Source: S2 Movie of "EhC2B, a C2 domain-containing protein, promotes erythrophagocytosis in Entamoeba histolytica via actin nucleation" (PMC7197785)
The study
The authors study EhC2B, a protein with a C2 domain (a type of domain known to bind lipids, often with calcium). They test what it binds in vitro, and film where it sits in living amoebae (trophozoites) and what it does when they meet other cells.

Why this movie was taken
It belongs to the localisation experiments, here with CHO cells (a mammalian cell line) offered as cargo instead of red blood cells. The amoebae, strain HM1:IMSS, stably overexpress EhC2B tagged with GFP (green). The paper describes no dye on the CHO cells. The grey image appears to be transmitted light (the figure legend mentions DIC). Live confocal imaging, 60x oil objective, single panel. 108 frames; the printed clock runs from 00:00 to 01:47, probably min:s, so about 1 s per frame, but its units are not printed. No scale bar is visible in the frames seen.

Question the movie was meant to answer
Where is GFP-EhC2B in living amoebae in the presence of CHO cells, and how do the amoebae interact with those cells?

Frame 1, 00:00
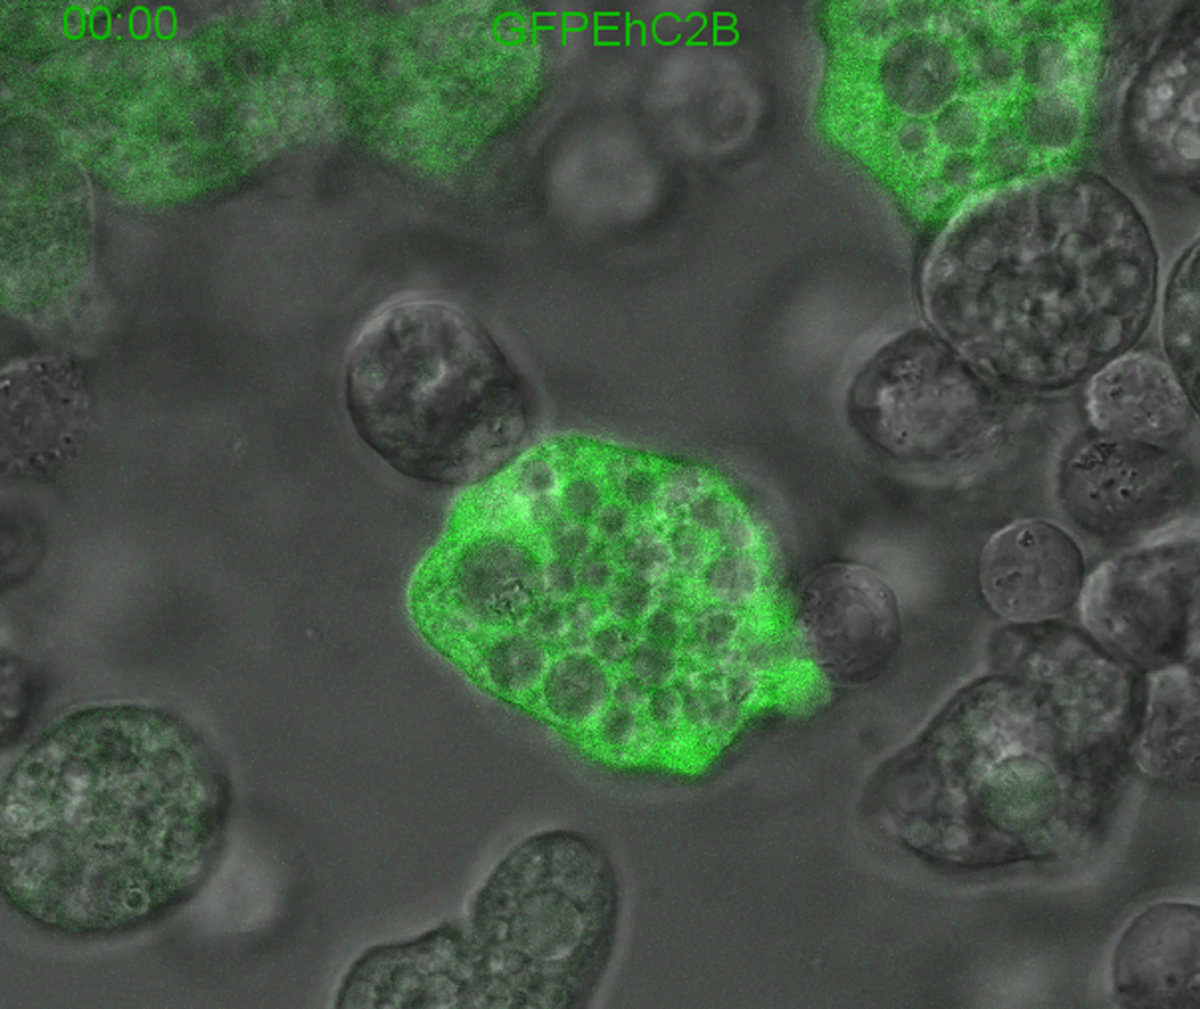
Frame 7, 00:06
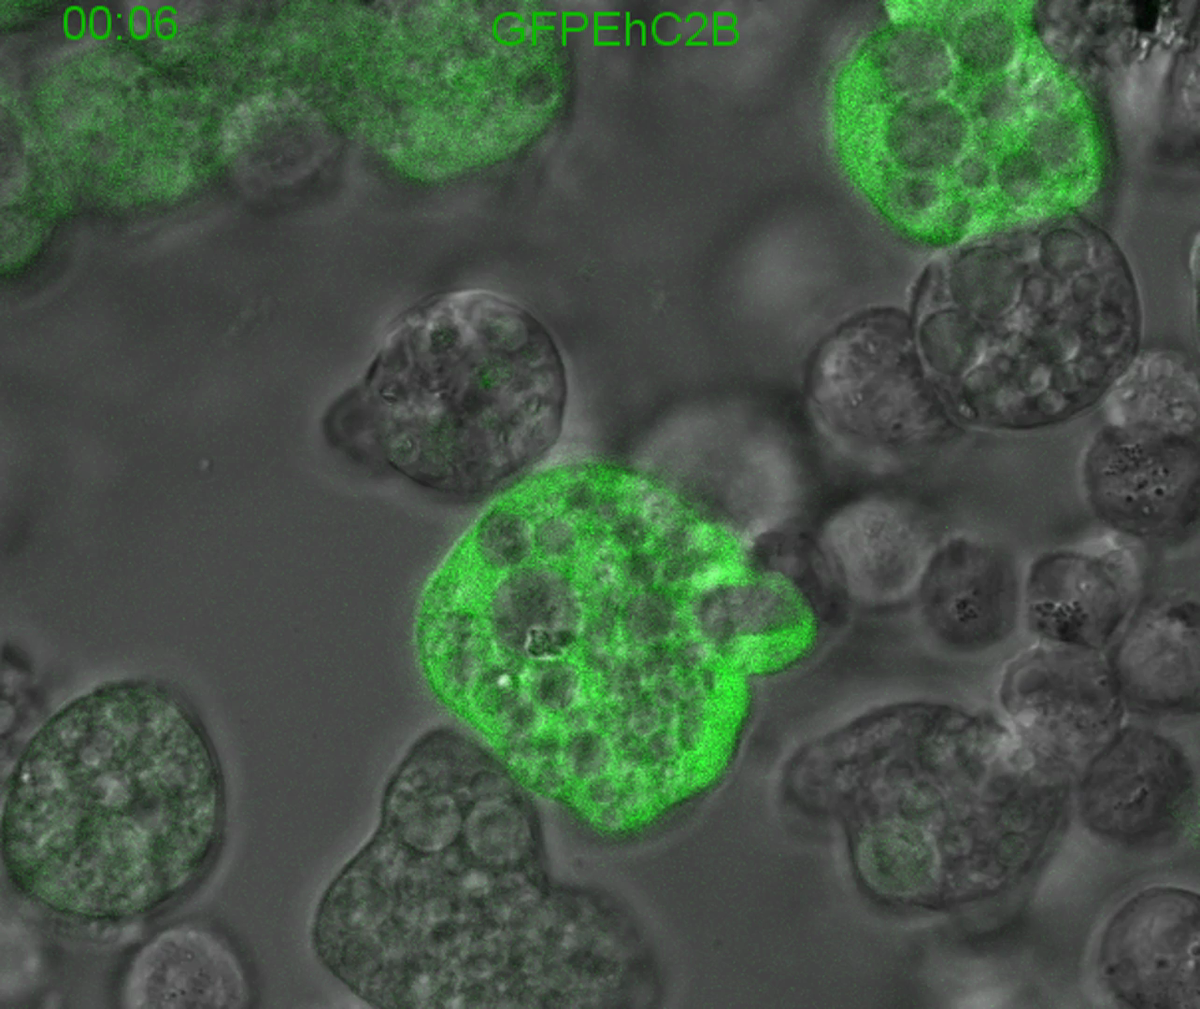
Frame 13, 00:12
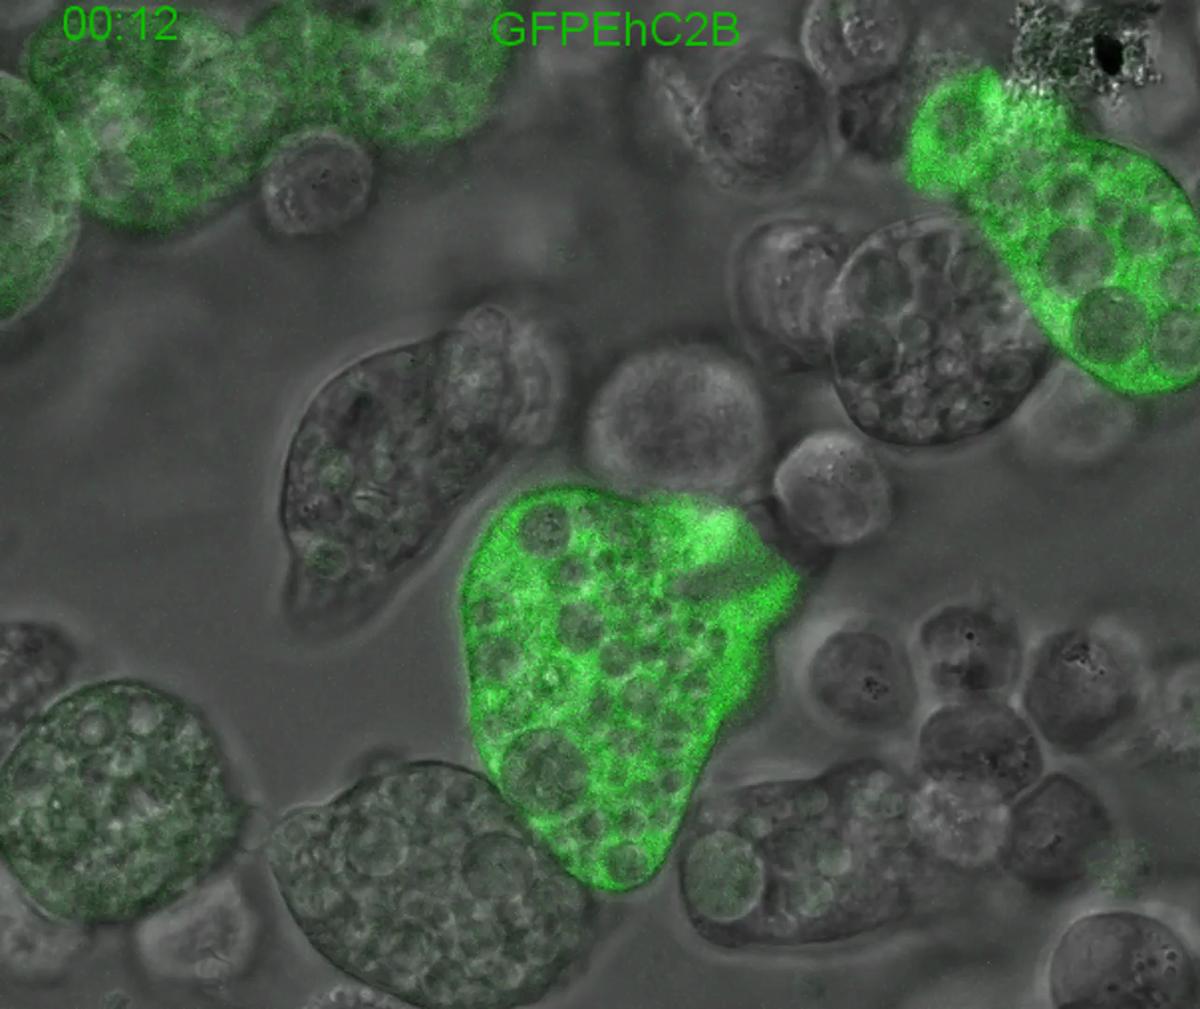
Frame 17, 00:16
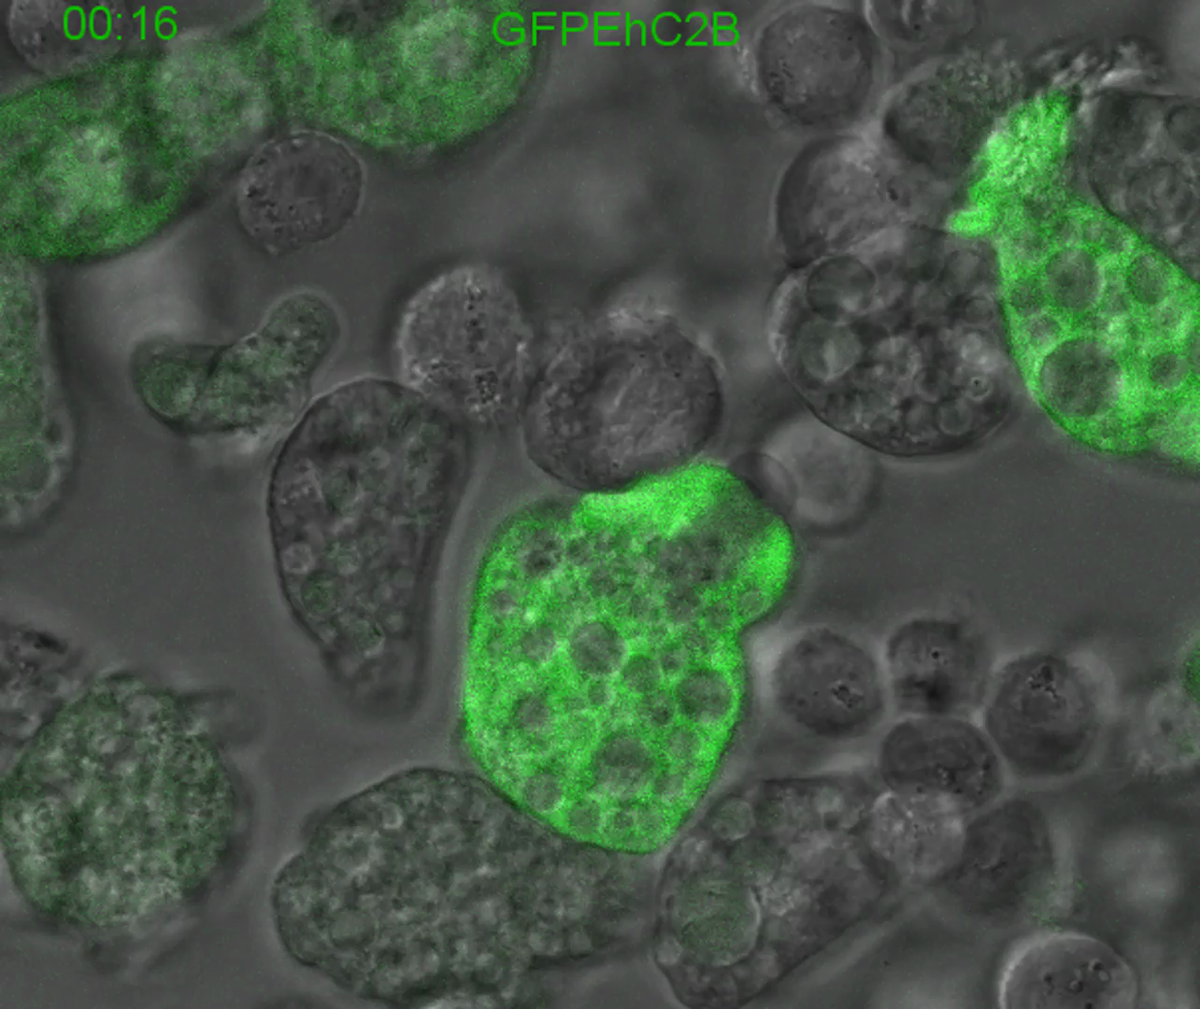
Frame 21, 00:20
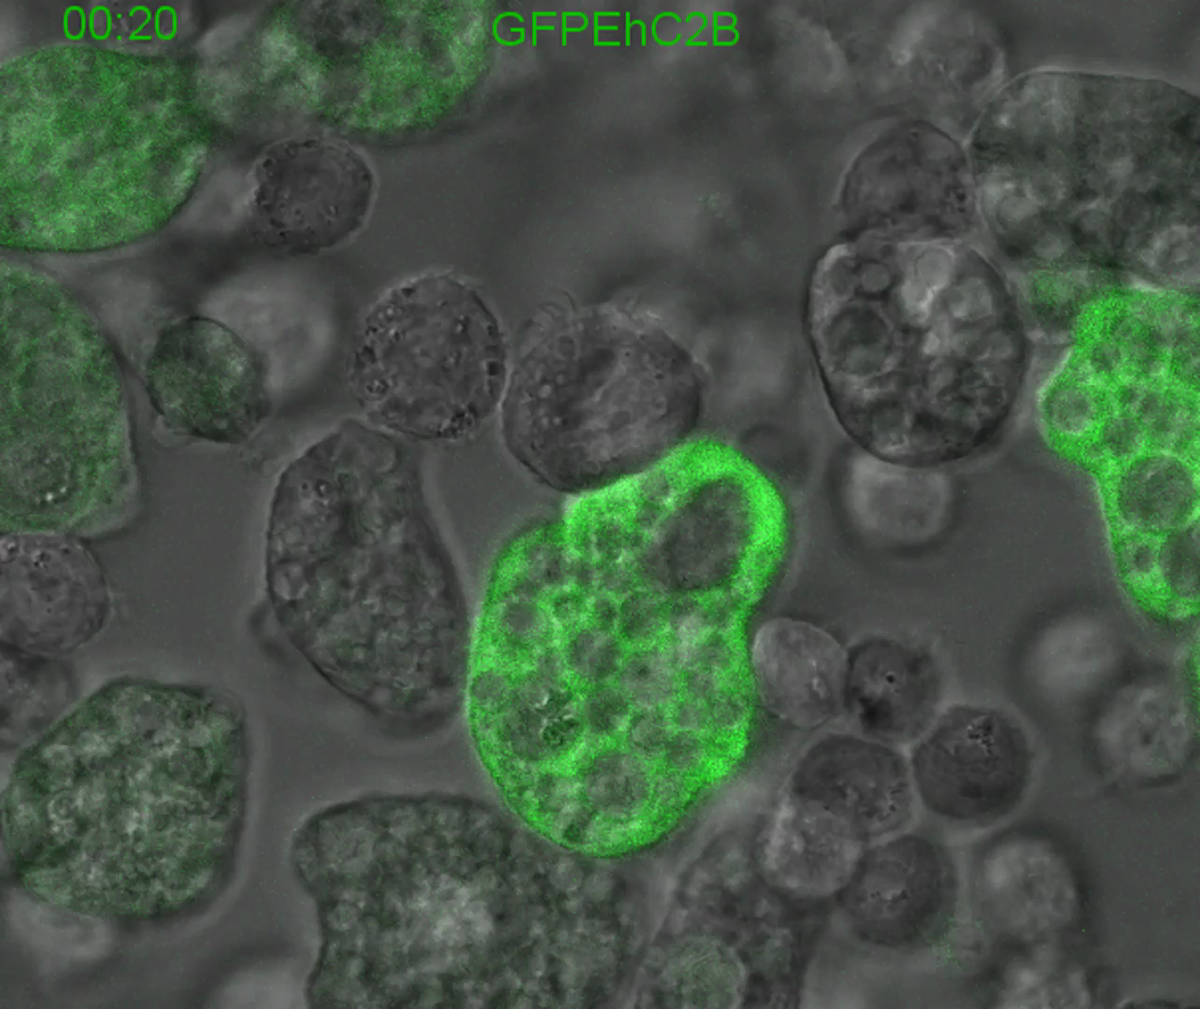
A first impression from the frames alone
A nearly GFP-negative amoeba carries round GFP-positive inclusions, the reverse of the pattern in bright amoebae. Frames: in the close-ups from frame 4 to about frame 16, a round internal body in this dim amoeba is more GFP-positive than the cytoplasm around it, and a second weaker one is visible in frame 4. It moves with the cell. In bright amoebae every vacuole and large body excludes GFP-EhC2B. The notes did not discuss it. Inference: the inclusion could hold material taken from a GFP-expressing amoeba (cannibalism or amoeba-to-amoeba nibbling), the cell's own GFP in an autophagic compartment, GFP retained in a nucleus, or autofluorescent digestive contents. Acidity often dims GFP, so a visible signal could mean a weakly acidic or young compartment.

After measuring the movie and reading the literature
Faintly green food vacuoles in an unlabelled amoeba
One amoeba that makes almost none of the green protein clearly carries several faintly green round vacuoles (one of three such amoebae examined, with a weaker second case); the signal is real, but its source is untested and nothing in the movie shows that it was eaten from another amoeba.

What cannot be settled comes first: there is one green channel, no untransfected control, no spectrum, no second marker and no z-stack, so the source of the light is untested.

Entamoeba feeds constantly, and its cytoplasm is packed with vacuoles holding fluid, bites of other cells and their remains. In an amoeba filled with GFP-EhC2B these vacuoles look like dark holes. The first reader noticed the opposite in a nearly unlabelled neighbour and suggested several sources, including material taken from another amoeba.

The green inclusions are real. They are clear in one of three GFP-poor amoebae examined, weaker in a second and absent in a third. With green separated from grey, the largest reads 14.7 +/- 1.0 against 2.6 +/- 0.5 in the cytoplasm around it, over 19 measured frames. The green does not follow the grey texture, and the edge matches a round vacuole in the transmitted-light image. There are more than reported: in most frames one or two large bodies and several small ones of similar brightness. That number, and granules in the largest, argue against a nucleus.

The contrast with bright amoebae may be mostly one of background. Bright cytoplasm reads about 44-76, so a vacuole at 15-25 looks black. Five readings of granule-containing vacuoles in the bright cell gave 13.1-26.3, at or above the 'positive' inclusions, though haze inflates them.

I favour weakly green digestive vacuoles seen against dark cytoplasm, probably autofluorescent digest (about 55%). Several measurements go against it. The third GFP-poor amoeba, full of vacuoles, has no signal, and the one weak expresser examined has none either. A presumed fresh bite in the bright cell reads only 6.0-11.9, so vacuoles are not generally this green. At nearly equal width an older vacuole (13.1) barely exceeds a fresh one (11.0-11.9), so brightening with digestion is not shown. Ghosts of dead cells read 8.6-10.5, below the inclusions. GFP eaten from another amoeba or a ghost (about 17%) and the cell's own GFP in autophagic vacuoles (about 17%) stay open; no uptake event was seen.

The other movies do not help: 0 of 4 inspected show such vacuoles, but none is a fair negative. The paper's passages do not discuss it. Its Fig 3J uses this sequence with a black-clipped green row that would hide the inclusions, and labels it in minutes, so the movie clock is probably not in seconds. The nearest opened work reports GFP-tagged kinases leaving new trogosomes. I found no report of green vacuoles in GFP-poor E. histolytica, but my search was limited.

Decisive tests: untransfected amoebae under the same settings, a spectral scan, and red-marked amoebae mixed with GFP amoebae. This is a sound observation in one cell with a probably ordinary cause.

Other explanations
1) GFP taken from another amoeba (live nibble, or eating a dead amoeba or ghost): about 17%. For: bright amoebae and green ghosts share the dish; only some GFP-poor cells have the signal, as chance meals would give. Against: no uptake seen; about 20% of bright cytoplasm; similar level in many vacuoles of different size; GFP normally dims in acid (established knowledge).
2) The cell's own GFP delivered to lysosomes by autophagy, with expression lost: about 17%. For: expression varies strongly between cells, and this too fits only some cells. Against: cytoplasm is at medium level; the weak expresser shows no such vacuoles; no autophagy marker.
3) Fluorescent medium drunk by the cell: about 5% as sole cause. For: similar level in many vacuoles. Against: medium reads 2.7 and the upper-right cell's vacuoles are empty.
4) Nucleus: under 2%. Trophozoites normally have one; here there are up to two large bodies plus small ones.
5) Light from another GFP cell above or below, or codec or display artefact: about 2-4%. Against: sharp edges matching a DIC vacuole and moving with the cell; no correlation with grey. No z-stack.

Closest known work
Nearest opened: PMC5524646 (passages): GFP-EhAGCK1/2 amoebae eating live CHO cells; same assay; the kinases leave new trogosomes. It differs in that signal is on cup and tunnel membranes, not in the lumen of vacuoles of GFP-poor cells.
PMC7197785 (source, opened, passages): GFP-EhC2B absent from new phagosomes; lumen light in GFP-poor cells not found there.
PMC8616307 (opened, passages): review of trogocytosis; cannibalism in Dictyostelium caveatum; no E. histolytica amoeba-to-amoeba GFP transfer in the passages found.
PMC6495370 (opened, passages): amoebae acquire and display human membrane proteins; donor and place differ.
PMC5574710, PMC9575557, PMC8308758: search results only (lysosome acidity in trogocytosis; Atg8 in phagosomes; Acanthamoeba autofluorescence).
Left as new: only the description of weak green light in several vacuoles of one GFP-poor amoeba, source unknown.

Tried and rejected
Display or codec artefact: rejected (no grey correlation, sharp DIC-matched edges). Nucleus: rejected on number and content. Medium fluorescence alone: medium 2.7 and a third amoeba without signal. A true reversal of the bright-cell pattern: not established, because some bright-cell lumens reach the same level, although haze may explain that. Proving that older granular vacuoles are brighter than fresh bites at matched size: failed (13.1 against 11.0-11.9 at 83-89 px). Rows of a check where the core finder missed its target or merged with outside were not used; smaller granular vacuoles (43-52 px) read 29-37 and were set aside as haze-dominated. Other movies as negatives: S6 clipped to zero, so uninformative. Literature searches found no direct match.

